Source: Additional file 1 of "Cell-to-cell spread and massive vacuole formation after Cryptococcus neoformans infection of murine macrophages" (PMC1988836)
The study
The authors let mouse macrophages take up the encapsulated yeast C. neoformans (Cn) in culture, then follow the live cells by time-lapse microscopy to see what becomes of yeast and host cells after phagocytosis.

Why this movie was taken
It is one of the live recordings of macrophages after Cn uptake. Macrophages (J774.16 macrophage-like cells or primary mouse peritoneal macrophages; the caption does not say which) were activated with IFN-γ and LPS, incubated with Cn for about 1 h, generally with an anti-capsule antibody as opsonin, washed and filmed. The Cn strain shown is not stated. Single greyscale transmitted-light panel, no fluorescent marker, 20× objective, no scale bar. Images were taken every 4 min; the authors say they selected frames for the movie. The printed clock runs from 188 to 284 min; its zero point is not stated. The authors may have added an arrow. No label in the first or last frame separates yeast from other round bodies.

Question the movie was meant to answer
What happens to the macrophages and the yeast cells over this period, and where are the yeast cells relative to the macrophages?

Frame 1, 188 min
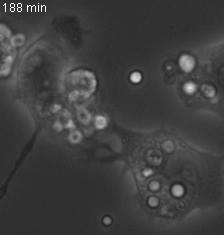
These mouse macrophages have taken up an encapsulated fungal pathogen, and the movie asks what becomes of both partners. Antibody bound to the capsule engages Fc receptors, actin drives the membrane around the yeast, and the resulting phagosome normally fuses with lysosomes; IFN-γ and LPS strengthen its killing chemistry. From other work, *Cryptococcus* tolerates this acidic compartment and may persist, bud, lyse its host, or leave it with the host intact.

At 188 min the lower macrophage is well spread, with a granular cytoplasm and an extended process reaching toward its left-hand neighbour. It appears to hold several smooth, round, refractile bodies, probably yeast, some with a rim that could be the phagosome membrane or the capsule. The upper right macrophage also carries large refractile bodies. The left macrophage is flattened, with a long thin tail, and ring-like bodies crowd one side beside a rounded, granular body that could be a large vacuole or another cell. Without a membrane or yeast marker, yeast, vacuoles and attached particles cannot be fully separated, nor can inside be told from on top.

Two smooth spheres lie clear of any macrophage, probably extracellular yeast. Whether they escaped uptake or were released earlier, one frame cannot say.

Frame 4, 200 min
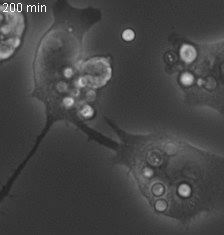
The macrophages keep their yeast-like cargo while the left one remodels and repositions its share. Its margin becomes sharper and its body narrower, a broad thin lamella spreads at the end opposite the tail, and a thick process comes to bridge toward the lower macrophage. Actin-driven protrusion with actomyosin contraction would explain this. The cluster of round bodies draws in from the side facing that neighbour and rearranges within minutes, probably carried by cytoskeletal transport and the cell's own shape change.

The lower macrophage holds its bodies in nearly the same arrangement, as expected if they sit in phagosomes; their changing brightness may be focus. The granular body beside the left macrophage keeps its own outline and bulges beyond the margin, favouring a separate rounded cell over a vacuole.

The two free spheres move in opposite directions, one leaving the field. *Cryptococcus* yeast are non-motile, so this is probably passive drift of unattached cells. No release or new uptake is evident.

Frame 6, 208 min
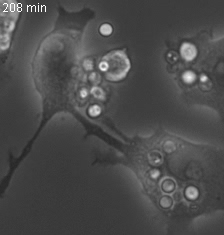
The left macrophage is shifting its yeast-like cargo outward while its main body stays nearly in place. Most of that shift comes in the first four minutes, so actomyosin contraction of the cell body or transport of phagosomes along microtubules are better candidates than cell migration. The bodies now collect in a bulge beside the thick cell body. Faint granular cytoplasm still surrounds part of the group, so the macrophage probably still holds them, and this is not yet evidence of expulsion.

The rounded granular body moves outward with them and becomes rounder and more distinct, with a ring-like body at its inner edge. That adds support for a separate cell, though a membrane connection remains possible.

The left and lower macrophages stay linked by two narrow processes, neither carrying a recognisable yeast. The lower macrophage extends a new ragged lamella and shifts several bodies inward without losing any. The free sphere drifts closer to the left macrophage but has not clearly made contact.

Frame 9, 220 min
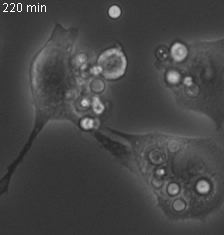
The left macrophage is withdrawing its leading lamella while its yeast-like cargo spreads along the margin facing its neighbours. The lamella narrows mainly after 212 min, as expected when actin protrusion gives way to retraction. The lowest bodies come to sit at the root of the process toward the lower macrophage. A smooth body beside the rounded granular cell stands out more clearly, and cytoplasm around the outermost bodies is hard to see. They could be nearing release, but none has separated, so expulsion or cell-to-cell transfer is not shown.

The lower macrophage pulls back its ragged lamella and becomes more compact, keeping its bodies; one more now resolves, probably through focus. The upper right macrophage advances toward the granular cell with its bodies in tow. Inside one of these, two small granules change orientation frame to frame, suggesting a fluid-filled vacuole.

The free sphere wanders back and forth and ends farther away, so its earlier approach was probably drift, not capture.

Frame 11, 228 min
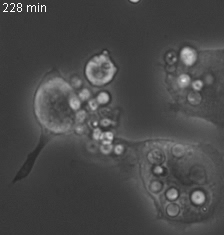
The left macrophage is rounding up, and its yeast-like cargo is being left outside the compact body. The leading lamella collapses first, by 224 min. Over the next four minutes the body becomes a sharply bounded oval and the tail pulls in so its tip is visible, consistent with lost adhesion and actomyosin contraction. The body remains intact, so this is not obvious lysis.

Most of the round bodies now form a loose band from the oval cell to the lower macrophage. Thin cytoplasm still surrounds some of them, and a broad, faint sheet has replaced the two narrow links around the lowest ones. Expulsion has become more plausible, and so has handover to the neighbour, but who owns the sheet is unclear and no yeast is seen entering the neighbour's main body.

The granular body, now with small surface projections, has a gap between it and the cluster, strengthening the case for a separate cell. The lower macrophage keeps its seven bodies; the upper right one reverses its advance, its cargo moving back with it.

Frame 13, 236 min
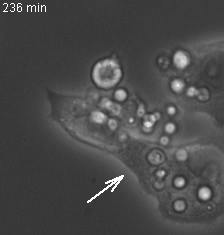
The left macrophage is reversing its rounding and re-spreading against its lower neighbour. By 232 min its long tail has shrunk to a stub, and by 236 min the oval body has flattened into a broad wedge, as expected if new actin protrusion and adhesion follow contraction. Cytoplasm again surrounds several yeast-like bodies, so the earlier impression that they were being left outside now looks too strong.

At the contact marked by the authors' arrow, the lower macrophage's own margin is still visible at 232 min but is lost by 236 min, when granular cytoplasm spans both cells along one smooth outer edge. Tight apposition, overlap or membrane fusion could each produce this.

Three bodies, probably the group that lay nearest this junction, move outward in the last four minutes to a row between the lower and upper right macrophages. They could be in thin lamella or already outside. The lower macrophage keeps its seven bodies, with no clear addition, so transfer remains unproven.

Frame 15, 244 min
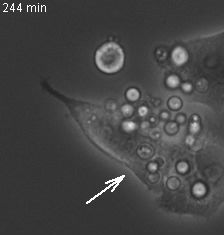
The left macrophage is drawing toward its lower neighbour, and their yeast-like cargo is coming into one common zone. Its stub stretches back into a thin tail by 244 min, probably because one adhesion holds while the body is pulled forward. The concave outer margin at the arrow straightens, and granular cytoplasm now runs behind it with no visible boundary. The lower macrophage's bodies also shift toward the junction, clearing its far side. This strengthens the case for fusion, although close overlap under shared tension would look similar.

The left macrophage's cluster disperses mainly after 240 min, while the row of three moves further toward the gap beside the upper right macrophage. Several bodies gain crisp, enlarged rims in that step, including ones in the lower macrophage, so focus may mimic phagosome swelling. Neither release nor transfer is established.

The rounded granular cell separates across clear background, while the smooth body that touched it stays with the macrophages. It is therefore a distinct cell, not a vacuole.

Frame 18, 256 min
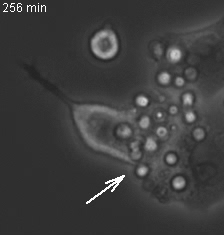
The lower macrophage appears to be passing three yeast-like compartments to the left macrophage, which contracts into a compact teardrop open on that side. A granule-containing vacuole, held in the lower cell since the first frame, moves from about five to seven yeast diameters from that cell's probable nucleus and comes to lie inside the teardrop. Two more of the lower cell's bodies follow together, mainly by 252 min, while three others stay near the nucleus, so this is selective movement and not drift. From other work, lateral transfer of *Cryptococcus* is rare, actin-linked and complete within ten minutes of membrane fusion (PMC1976318). Fused cytoplasm or overlapping cells could look similar here.

A fourth body of the lower macrophage reaches the outer margin at the arrow, where the smooth edge breaks into a step. The uppermost body of the left cell's cluster moves the opposite way by 248 min.

The left cell's rim thickens and brightens as it rounds up, and its tail stretches into a thread, probably held by a remaining adhesion. The enlarged rims seen at 244 min have mostly faded, favouring focus over phagosome swelling. No body clearly leaves the group.

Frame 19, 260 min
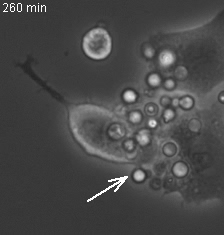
The lower macrophage is pulling its margin away from the arrowed contact, leaving one of its own yeast-like bodies at the very edge. Its nearest inner bodies move inward and its lower border recedes, probably by actomyosin contraction, while the arrowed body moves slightly outward. This body lay well inside the lower macrophage until about 248 min; clear background now faces its outer side and no enclosing membrane is visible there. It may be emerging from the host or resting outside the retracting edge, but it remains in contact, so expulsion is possible rather than shown.

The former smooth outline has become a notch here, weakening the case for lasting fusion. The left macrophage's rim is still open toward the cluster, however, and the granule-containing vacuole and the pair that came from the lower cell stay with it. At the opposite edge another body projects into clear background, and two more lie beyond the lower macrophage's bright upper margin, beside the upper right macrophage; their ownership is uncertain.

The tail stays anchored, its tip now visibly splayed. Crisper rims on many bodies again suggest a focus change.

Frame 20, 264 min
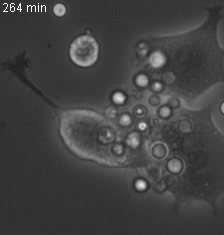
The yeast-like body last marked by the arrow now moves independently of its neighbours, which strengthens the case that it sits outside the macrophages. Most cells and cargo shift together, probably as the stage drifts, but this body slides away from the left macrophage along the lower macrophage's outer edge. Background surrounds most of it, while thin cytoplasm and faint vacuole-like bodies lie just inside. It keeps close to the margin, perhaps held by capsule, antibody or a thin membrane, so complete expulsion is still not shown.

Against the shared shift, the left macrophage keeps its teardrop shape, open side and anchored tail. The granule-containing vacuole and the pair received from the lower cell also keep their places in it, as expected of internal cargo. Its lower border now runs further toward the lower macrophage, so fusion and overlap both remain possible.

Within the central cluster, one body moves off a small dark granule it had touched; the granule stays behind, so it was probably not a bud. The vacuole with two granules at the upper right macrophage's edge resolves again, probably through focus.

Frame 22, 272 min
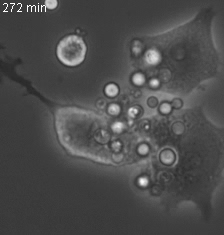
The lower macrophage may be losing another yeast-like body to the left macrophage's side of the junction, a fourth candidate for transfer. Most of its own movement comes by 268 min; the next step largely follows the shared field drift. It ends inside the left cell's continuous lower border and loses its bright rim. Transfer between hosts or movement through fused cytoplasm would fit, but without a membrane marker, passage above or below a thin edge would look similar. The three bodies that crossed earlier stay with the left cell and make the stronger case.

The left macrophage's cluster moves toward its upper margin while the granule-containing vacuole lags behind, suggesting uneven cytoskeletal transport or flow. In the cluster, a small bright body elongates against a ring-bound vacuole by 268 min, and most of it lies over or inside that vacuole by 272 min. Vacuole fusion is possible, as is overlap.

The body at the lower macrophage's outer edge shifts back toward that cell instead of separating, so it is probably still tethered and its expulsion remains unproven. The left cell's tail thickens, probably as cytoplasm refills it.

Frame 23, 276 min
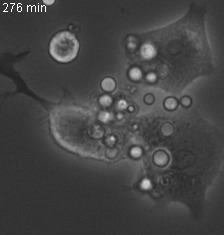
The fourth transfer candidate is drifting back to the margin, which weakens the case that the left macrophage has taken it. While nearby cargo follows the shared shift, this yeast-like body moves outward to the notch between the two macrophages, where its ownership is again unclear. The three bodies that crossed earlier, including the granule-containing vacuole, do not return. The body at the lower macrophage's outer edge also moves outward but stays against that cell. A small pointed edge now shows on its far side, perhaps a thin membrane process still holding it.

In the central cluster, the small bright body separates from the ring-bound vacuole, which keeps a smaller granule. The apparent entry at 272 min was therefore more likely overlap than vacuole fusion.

Two bodies between the lower and upper right macrophages move together against the shared shift, toward the open gap. They remain touching, so they may be linked or carried by a thin lamella; release is possible but unproven.

The left macrophage sends out fine spikes from its tail and upper margin, probably new actin protrusions.

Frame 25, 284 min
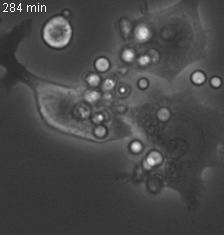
The left macrophage is separating from its lower neighbour and keeps three yeast-like bodies that the neighbour held at the start. A bright gap opens along part of their boundary by 280 min and widens by 284 min. The granule-containing vacuole and the pair lie on the left cell's side, six to eight yeast diameters from the lower nucleus, against about three at 228 min. This is the movie's best evidence for cell-to-cell transfer, and it argues against lasting whole-cell fusion. Brief local fusion or release and re-uptake could each do it; the side facing the cluster stays unclear, and inside cannot be told from on top.

The fourth candidate ends in the notch, mostly ringed by background, so it was not lastingly captured and may have been released. Two bodies also travel, in two similar steps beyond the shared drift, into the clear wedge between the lower and upper right macrophages, touching at 280 min and apart by 284 min. This suggests release without lysis, though their earlier phagosome is unproven. The formerly arrowed body instead overlaps a large one at the lower cell's edge. The left cell's tail broadens into a sheet, probably through renewed actin-driven spreading.

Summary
Activated macrophages hold *Cryptococcus* taken up by phagocytosis, normally in acidified phagosomes, which from other work the yeast can survive. Here the hosts stay intact, keep remodelling, probably through actin protrusion and actomyosin contraction, and exchange part of their cargo. From 188 to 220 min the left macrophage spreads and then withdraws a lamella, gathers its yeast-like bodies toward its neighbours, and links to the lower macrophage by thin processes. It rounds up by 228 min, re-spreads by 236 min, and draws against that neighbour at the arrowed contact. Between 244 and 256 min, as it contracts into a teardrop, three of the seven bodies the lower macrophage had held move into it, including a granule-containing vacuole. From 260 min the lower macrophage retracts from the junction, leaving another of its bodies at its outer edge and, later, one in the notch. By 284 min a visible gap divides part of the two cells, with the three bodies on the left cell's side, and a separate pair has moved into clear background. No macrophage visibly lyses.

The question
Yeast-like bodies appear to pass from one living macrophage to another. The three bodies can be followed from the lower macrophage (228–240 min), across the junction (244–256 min), to the left macrophage, where they remain as the cells part (280–284 min). Others of the lower cell's bodies stay near its nucleus, so drift does not explain it. The authors' arrow marks this contact from 232 to 260 min. Similar lateral transfer is described elsewhere, as rare and dependent on actin or host motility (PMC1976318), and in other work as exocytosis followed by phagocytosis (PMC9302974); this movie cannot tell which route was used. Release without lysis is suggested by the pair in the open wedge (280–284 min) and by the body in the notch, which came from inside the lower macrophage. Without membrane or yeast markers, inside, on top and overlapping cannot be fully separated, and not every round body need be a yeast. No budding is clearly seen.

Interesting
1. The cargo that crosses includes a vacuole with small, shifting granules, and two bodies that move as a pair (244–256 min). It could be a fluid-swollen phagosome with yeast debris or a vacuole without live yeast, so transfer may not be limited to intact yeast. That it crossed is likely; its content is uncertain. Labelled yeast, LAMP-1 and differently coloured host membranes would tell.

2. The left macrophage rounds up and re-spreads within about 12 min (224–236 min), just before the hosts press together. Contraction might help bring cargo to the contact, but this is one cell pair and cause is a guess. Lifeact imaging, with myosin II or ROCK inhibition, could test whether transfer and release depend on it.

3. The rounded granular body beside the left macrophage separates with small surface projections (228–244 min). It is quite surely a distinct cell; whether it is dying, detached or only loosely adherent is unknown. Annexin V, a viability dye and a macrophage marker could distinguish these.

